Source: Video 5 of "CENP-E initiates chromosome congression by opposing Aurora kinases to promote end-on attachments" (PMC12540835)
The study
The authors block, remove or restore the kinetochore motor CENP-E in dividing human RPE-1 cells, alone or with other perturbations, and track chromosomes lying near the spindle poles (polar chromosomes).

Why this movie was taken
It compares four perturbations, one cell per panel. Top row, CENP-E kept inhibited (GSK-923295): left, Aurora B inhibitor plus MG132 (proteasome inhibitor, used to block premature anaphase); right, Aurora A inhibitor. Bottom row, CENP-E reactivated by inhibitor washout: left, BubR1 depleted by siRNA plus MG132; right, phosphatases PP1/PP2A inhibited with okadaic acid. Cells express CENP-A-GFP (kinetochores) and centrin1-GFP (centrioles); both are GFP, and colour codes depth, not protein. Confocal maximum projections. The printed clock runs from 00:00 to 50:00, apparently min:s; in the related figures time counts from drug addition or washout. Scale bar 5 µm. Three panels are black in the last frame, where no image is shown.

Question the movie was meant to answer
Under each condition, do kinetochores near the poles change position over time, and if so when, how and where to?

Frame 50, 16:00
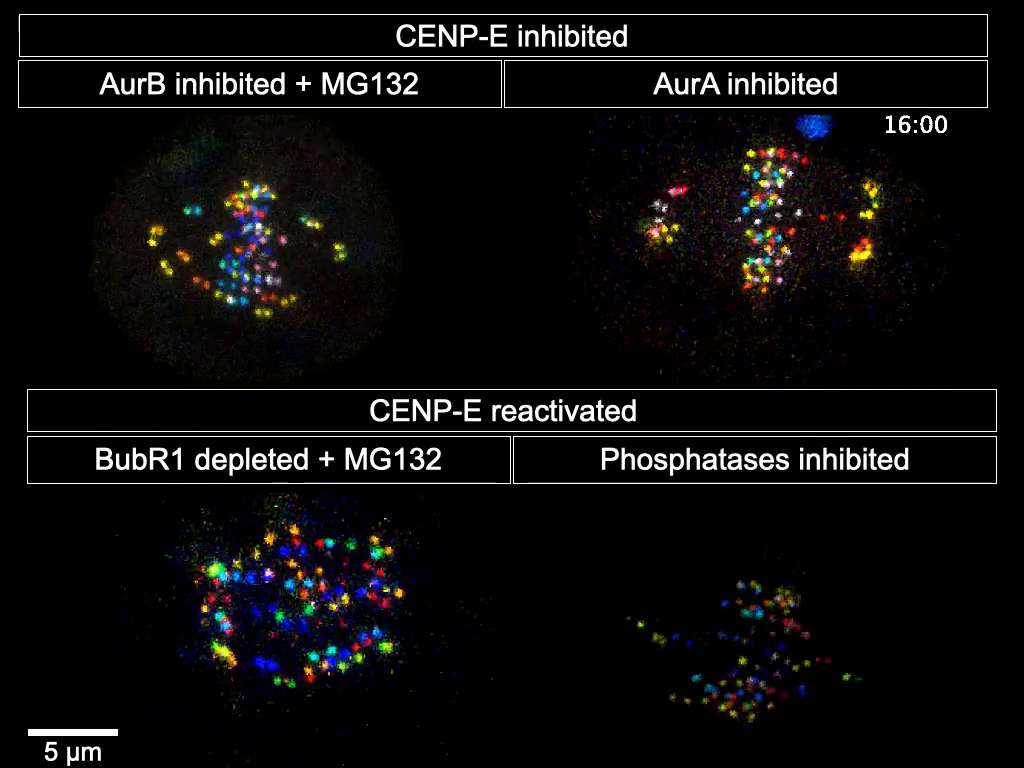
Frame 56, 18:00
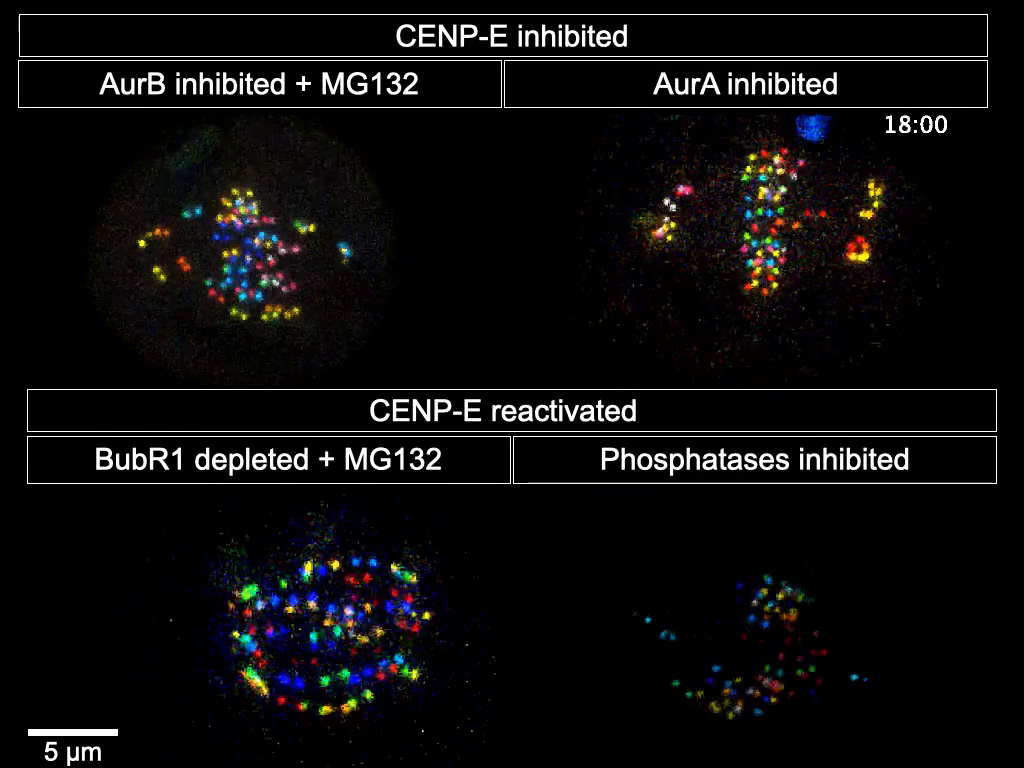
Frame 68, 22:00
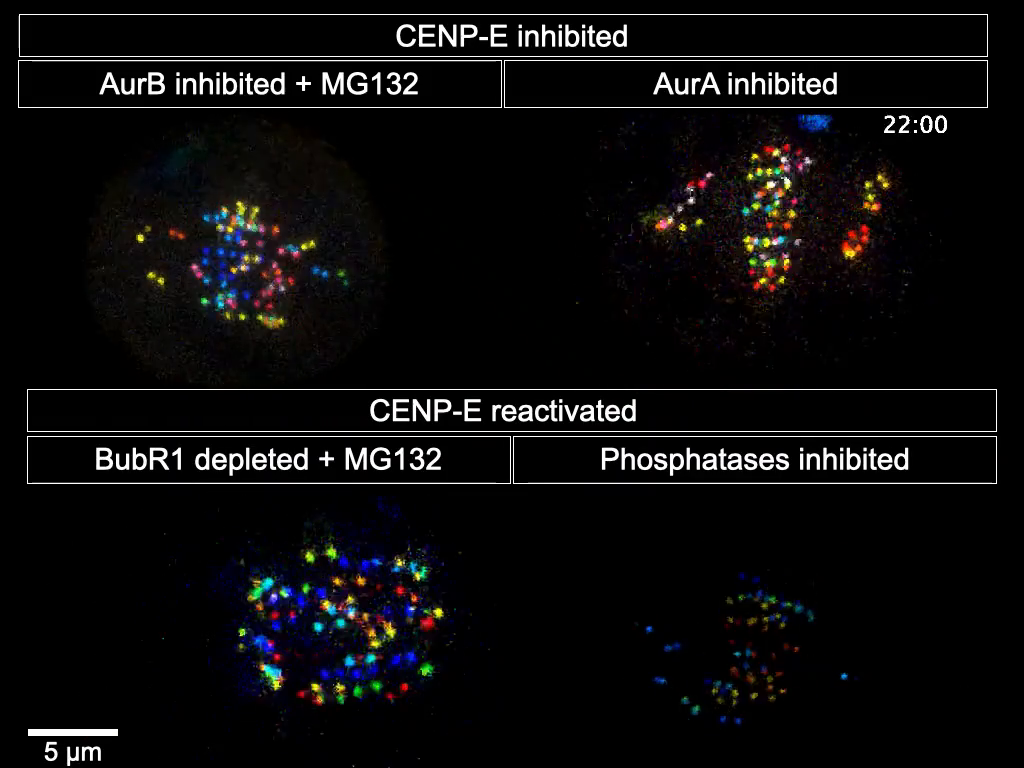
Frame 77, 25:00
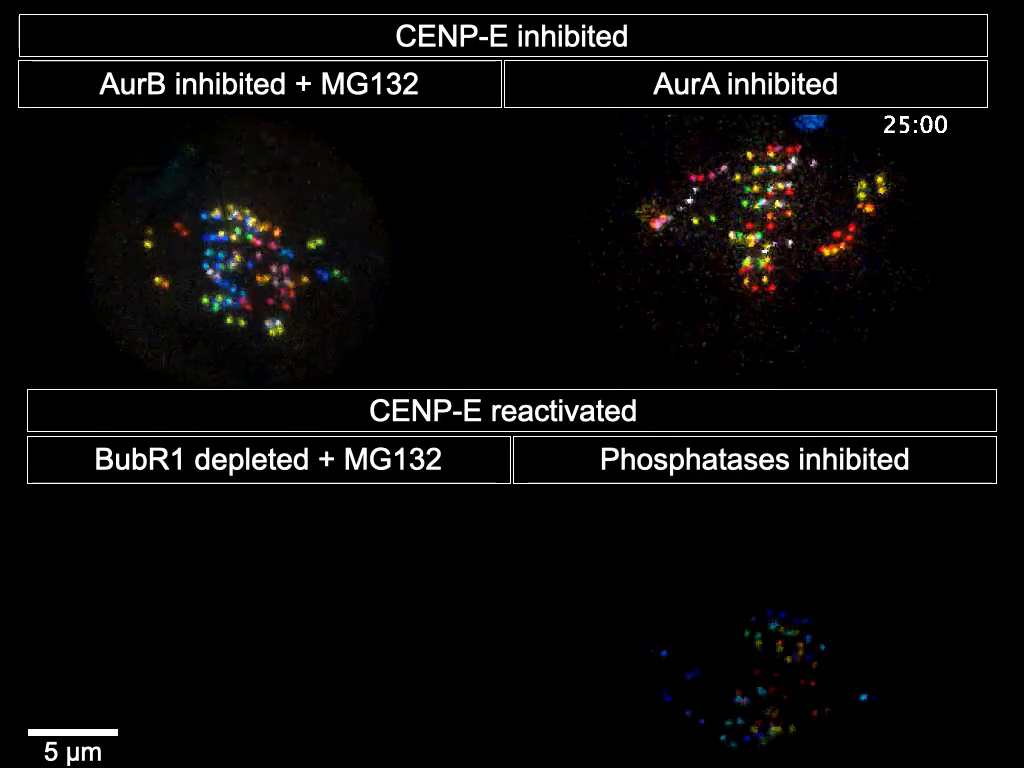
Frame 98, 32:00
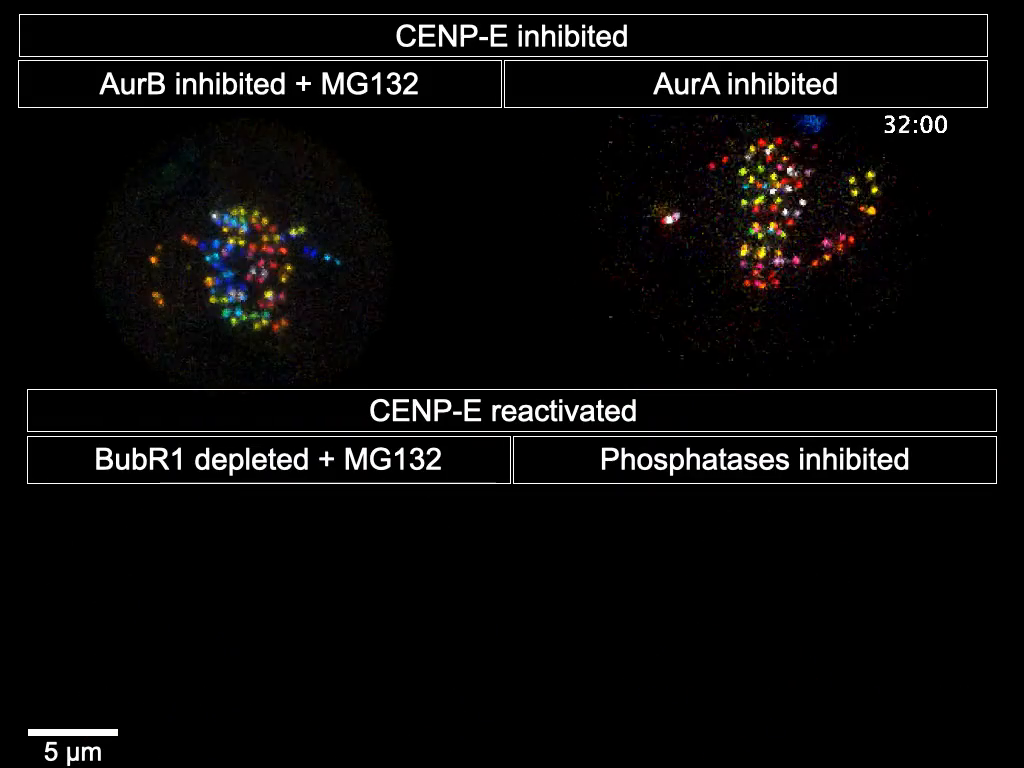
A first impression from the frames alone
The spindle probably tilts in depth, so part of the 22:00 'burst of congression' could be projection overlap. Seen: at 00:00 both pole groups share about the same depth code and the plate is narrow. From about 18:00 the plate broadens in projection, and its two faces take opposite ends of the depth code. The group beyond one face takes the code of the opposite face, so the pole groups now lie at different depths. Inference: this is the geometry expected if plate and spindle axis tilt together. A pair that 'touches' the plate may then only overlap it in projection, which could also explain the pair that touched and was outside again at 25:00. The notes do not use this depth relation. Arrivals before about 16:00 are much less affected.

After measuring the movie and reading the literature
The tilt is real but barely changes counts
In this one Aurora B-inhibited cell the chromosome plate tilts in depth by roughly 20 degrees after about 14 minutes, which explains part of its widening and makes one or two chromosomes look closer to it than they are, but hardly changes how many chromosomes are counted as far from it.

The limits come first. The z-stacks that would decide this are not available; depth is read from colour, in one cell, and kinetochore pairs could not be followed in 3D inside the plate.

Within those limits the observation holds. For 13 minutes depth does not rise across the plate in any of 14 time points. From 17 to 44 minutes it does in 28 of 28, and in 26 of 28 when mixed colours are removed. The pole groups separate in depth in the opposite sense, clearly from 22 minutes and by about 3 um after 31 minutes. That is the geometry of a spindle tipping out of the imaging plane, by roughly 15-30 degrees in the plate. A computed 20-degree rotation of the flat time points was recovered as 16.6 degrees. The poles show less depth difference than a rigid tilt predicts until 31 minutes, which may be poor measurement or a plate that tips first. The cause is untested. The Aurora A-inhibited panel shows a similar gradient in 13 of 15 later time points but also in 3 of 11 earlier ones, so I do not connect the tilt with a drug.

The plate widens for two reasons. The depth gradient accounts for 34-55% of the added variance; the rest is real thickening, loosening or new arrivals. I had overstated the share of tilt.

The inference about congression is partly right. Spots more than 3 um from the plate fall from 24 to 12.5 before strong tilt, and thereafter projected and corrected counts differ by about one. So overlap does not create a large false burst in net counts. At 2 um the plate-based equator makes projection overcount outsiders, but a pole-based equator gives either sign, so no direction should be claimed there.

For individual pairs the warning is useful. Of three followed, the right pair that seemed to touch at 21-22 minutes stays about 3 um off-plane throughout and meets a face of opposite depth: probable overlap. A left pair approaches less after correction than in projection, but its intervals overlap. A third truly arrives.

The paper prints this cell in Fig 5b without comment on tilt, measures in x and y on projections, and names z-movement only as a reason for lost tracks. Fitting a plane in 3D is established. The paper's Aurora B result rests on 28 cells, and this one cell does not test it. The finding is an ordinary measurement caution with a small net effect.

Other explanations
1. The plate also thickens in itself (loosening under Aurora B inhibition, plus newly arrived pairs). Supported as a companion: 45-66% of the extra variance remains after the depth fit. As a replacement for tilt ~7%: it predicts no opposite depth gradients in plate and poles.
2. Colour artefact (mixed hues, changed depth table, focus shift). For: white spots are ambiguous, AurA colours shift near 35:00, clean subset not significant at 23-24 min. Against: a uniform shift makes no left-right gradient; 26 of 28 clean time points agree. ~5%.
3. Plate tilts more, or earlier, than the pole axis. For: plate ~19 deg while pole groups give ~5 and 9 deg at 18-30 min. Against: few pole spots, wide interval, polar kinetochores mixed with centrioles, yellow codes compressed. ~15%, not excluded.
4. Overlap explains much of the 22:00 burst. Net counts speak against it, but pairs were not tracked in 3D; ~8%.

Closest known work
PMC12540835 (source, opened): z-movement named as a cause of lost tracks; 2D distances; tilt not quantified.
PMC12935310 (passages opened): nearest method; 3D RPE1 kinetochore tracking with a plane fitted to define the plate frame. Same remedy; differs in having no CENP-E or Aurora perturbation in the passages read.
PMC12540731 (passages opened): companion study, same 2D tracking and same z-movement sentence.
PMC4282051 (passages opened): congression after CENP-E/CENP-Q depletion; tilt not addressed in passages read.
PMC3688943 (search listing only): spindle orientation in 3D microwells.
Left as new: only the size of the tilt and its small net effect in this one example cell.

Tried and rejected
Rejected: my earlier statement that tilt explains most of the broadening; the fixed-membership test gives 34-55%. First AurA run read label text and was discarded, redone in a check. Results against my reading: significant opposite gradient at 6 min; clean subset not significant at 14-16, 23 and 24 min; pole difference consistent with zero at 18-21 min and smaller than a rigid tilt predicts until 31 min; 2 um counts change sign with the equator definition; AurA shows scattered gradients before 22 min; okadaic panel inconclusive. The clean subset widens the pink pair's 23-24 min corrected intervals to reach -0.3 um, so its corrected distance is uncertain then. Seeds that fell on other spots (right cyan at 22 and 24 min) were not used.

